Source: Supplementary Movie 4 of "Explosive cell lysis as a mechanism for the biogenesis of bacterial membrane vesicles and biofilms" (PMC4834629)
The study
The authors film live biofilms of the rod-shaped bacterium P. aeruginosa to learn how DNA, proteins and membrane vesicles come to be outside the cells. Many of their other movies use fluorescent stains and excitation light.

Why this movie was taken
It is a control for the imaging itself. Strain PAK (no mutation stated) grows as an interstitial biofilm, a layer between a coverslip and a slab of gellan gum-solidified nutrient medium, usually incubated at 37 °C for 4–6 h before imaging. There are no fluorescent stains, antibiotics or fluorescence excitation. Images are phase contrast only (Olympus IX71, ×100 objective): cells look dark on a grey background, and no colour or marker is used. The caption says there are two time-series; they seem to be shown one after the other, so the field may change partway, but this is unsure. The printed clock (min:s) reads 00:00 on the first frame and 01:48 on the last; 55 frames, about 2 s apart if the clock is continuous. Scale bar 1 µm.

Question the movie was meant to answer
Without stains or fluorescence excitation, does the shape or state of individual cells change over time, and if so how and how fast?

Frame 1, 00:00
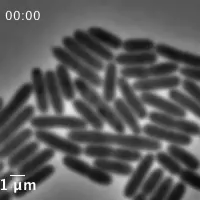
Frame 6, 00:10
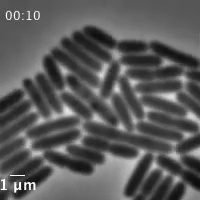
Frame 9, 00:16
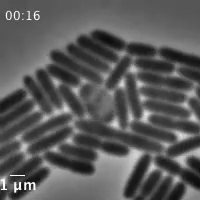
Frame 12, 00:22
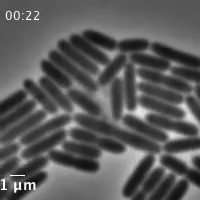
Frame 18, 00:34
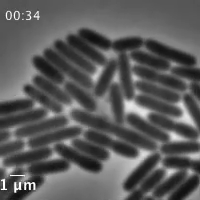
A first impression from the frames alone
Both cells that lysed were patchy rods for at least 12 s before losing shape. Seen: in each series the rod that later exploded already had dense polar material and a paler, mottled middle when the series began. It kept that pattern as a straight-sided rod for at least 12 s, while most neighbours stayed evenly dark. Established: an endolysin is expected to act on the wall, and wall failure alone should give a shape change first. Inference: a cytoplasmic or inner-membrane change (holin-like leakage, plasmolysis-like retraction or nucleoid/cytoplasm condensation) may come before wall failure, so the visible explosion would be the end of a longer programme. The onset is not captured in either case, and there are only two cells.

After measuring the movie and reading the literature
Patchy insides seen before some bacteria burst
Both bacteria that burst in this movie had dark ends or spots and a pale, mottled middle for at least 12 seconds while still rod-shaped, but two similar-looking neighbours did not burst while filmed, so the pattern may come before bursting without predicting it.

What could not be tested comes first. No movie here has a lys or holin mutant, a membrane-potential dye or a pyocin label, and rods were not scored blind against outcome. Cause and predictive value are therefore open, and the available count speaks against prediction: of four patchy rods measured in this movie, two burst and two did not within 58 s.

The observation itself holds. In both spliced series (splice at frame 25/26) the rod that bursts is already uneven when filming starts. In series 1 it is long and constricted, with a dark pole, a pale stretch and dark spots. In series 2 it has two dark ends and a pale mottled middle. Intensity SD along the axis is 10.7-11.9 and 13.5-14.4 grey levels, against medians of 2.3-4.2 in segmented neighbours. These axes were placed by eye and slightly overshoot, which favours the lysing cells. The pattern is steady for 12 s; neither onset nor progression is seen. Neighbours D (SD 9-11) and E (SD 12) stay rods; E may be overlap or edge shading.

Counting this movie and the others opened, five events show a rod stage in phase contrast: three clearly patchy, one unclear (Movie 1) and one evenly dark at low resolution (Movie 6). A universal stage is not established.

One cell bears on mechanism. In Movie 5 a PAO1 rod expressing GFP from the holin promoter is patchy for the 30 s before rounding. GFP fills its pale middle and total GFP is flat while it is a rod, then measures about 17% lower in the round frame, possibly geometry or focus. In that cell, a gap left by a shrunken protoplast is unlikely and gross protein loss before rounding is not seen. Ion leakage or depolarisation remains possible. The two PAK cells carry no such reporter.

The order "programme first, wall failure later" is expected: the authors saw holin-promoter activity in all 74 exploding cells, and holins were later implicated genetically. The nearest paper, on P. protegens, shows labelled R-tailocins gathering at poles before rounding and lysis. Such assemblies could be the dense material, but pyocin structural genes are dispensable for eDNA release, and condensed cytoplasm or inclusions fit equally well.

The source pictures a patchy rod in Fig. 3d but does not describe it in the parts I read. What is new is small: an unlabelled patchy rod stage of at least 12 s in two unstained cells. Next: score rod texture blind in long films, with mutants and a tagged pyocin sheath.

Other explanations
1. Ordinary heterogeneity, inclusions or nucleoid zones in long or dividing cells, unrelated to lysis (about 30%): for it, D and E, the even Movie 6 cell, and lysing cells being longer than neighbours here and in the paper. Against: both lysers here are patchy and most segmented neighbours are not.
2. Holin-like membrane change before wall failure (about 10%): untested. In 1 Movie 5 cell GFP did not fall while the cell was a rod, and the paper says round cells exclude EtHD-2. Measured total GFP was about 17% lower in the round frame (19,867), which could be geometry, focus or some loss. Ion leakage, depolarisation, or GFP entering the periplasm are not excluded.
3. Plasmolysis-like retraction (about 5%): predicts GFP missing from the pale middle; in that 1 cell GFP is not depleted there and r(phase, GFP) is +0.35 to +0.77. Different strain, small blurred image; not tested in the PAK cells.
4. Overlap, edge halo or compression (about 5% for the lysing cells): the pattern travels with the cell over 7 frames and is also seen on another microscope. More plausible for E.

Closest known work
Nearest: PMC7815802 (opened): P. protegens CHA0 with mitomycin C; fluorescent R-tailocins appear at cell centre, move to the poles and form foci before the cell becomes spherical and lyses. Same: polar material precedes rounding and bursting. Differs: species, induced, labelled, minutes. Left as new: an unlabelled phase-contrast patchy stage lasting >=12 s in 2 uninduced P. aeruginosa PAK cells; its link to tailocins is untested.
PMC4834629 (source): the explosion, Lys dependence and P-hol expression; patchy rod pictured in Fig. 3d, not described in the parts read.
PMC8609362 (passages opened): P. aeruginosa delta-xerC; pyocin reporter rises until explosive lysis, sometimes through spheres; also an occasional lysing cell without strong GFP. No interior texture in passages read.
PMC8131026 (passages opened): AlpB, CidA and Hol contribute to Lys-mediated eDNA release; genetics, not single-cell interiors.
PMC13411936 (passages opened): phase time-lapse at 5 min steps; no pre-lysis texture in passages read.

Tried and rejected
First automatic segmentation merged touching cells and split the series 2 lysing rod into two blobs; it gave high-variance false controls, so I used strict segmentation for controls and hand-placed axes for lysers. Tested for a rise in contrast before rounding in the main movie: none. Tested for non-lysing patchy rods: found two, against specificity. Tested whether GFP is excluded from either zone in Movie 5: no strong exclusion, small dips at the tapering ends; total GFP about 17% lower in the round frame. Searches for pre-lysis phase-dark condensation or polar phage accumulation found nothing closer than the tailocin paper.

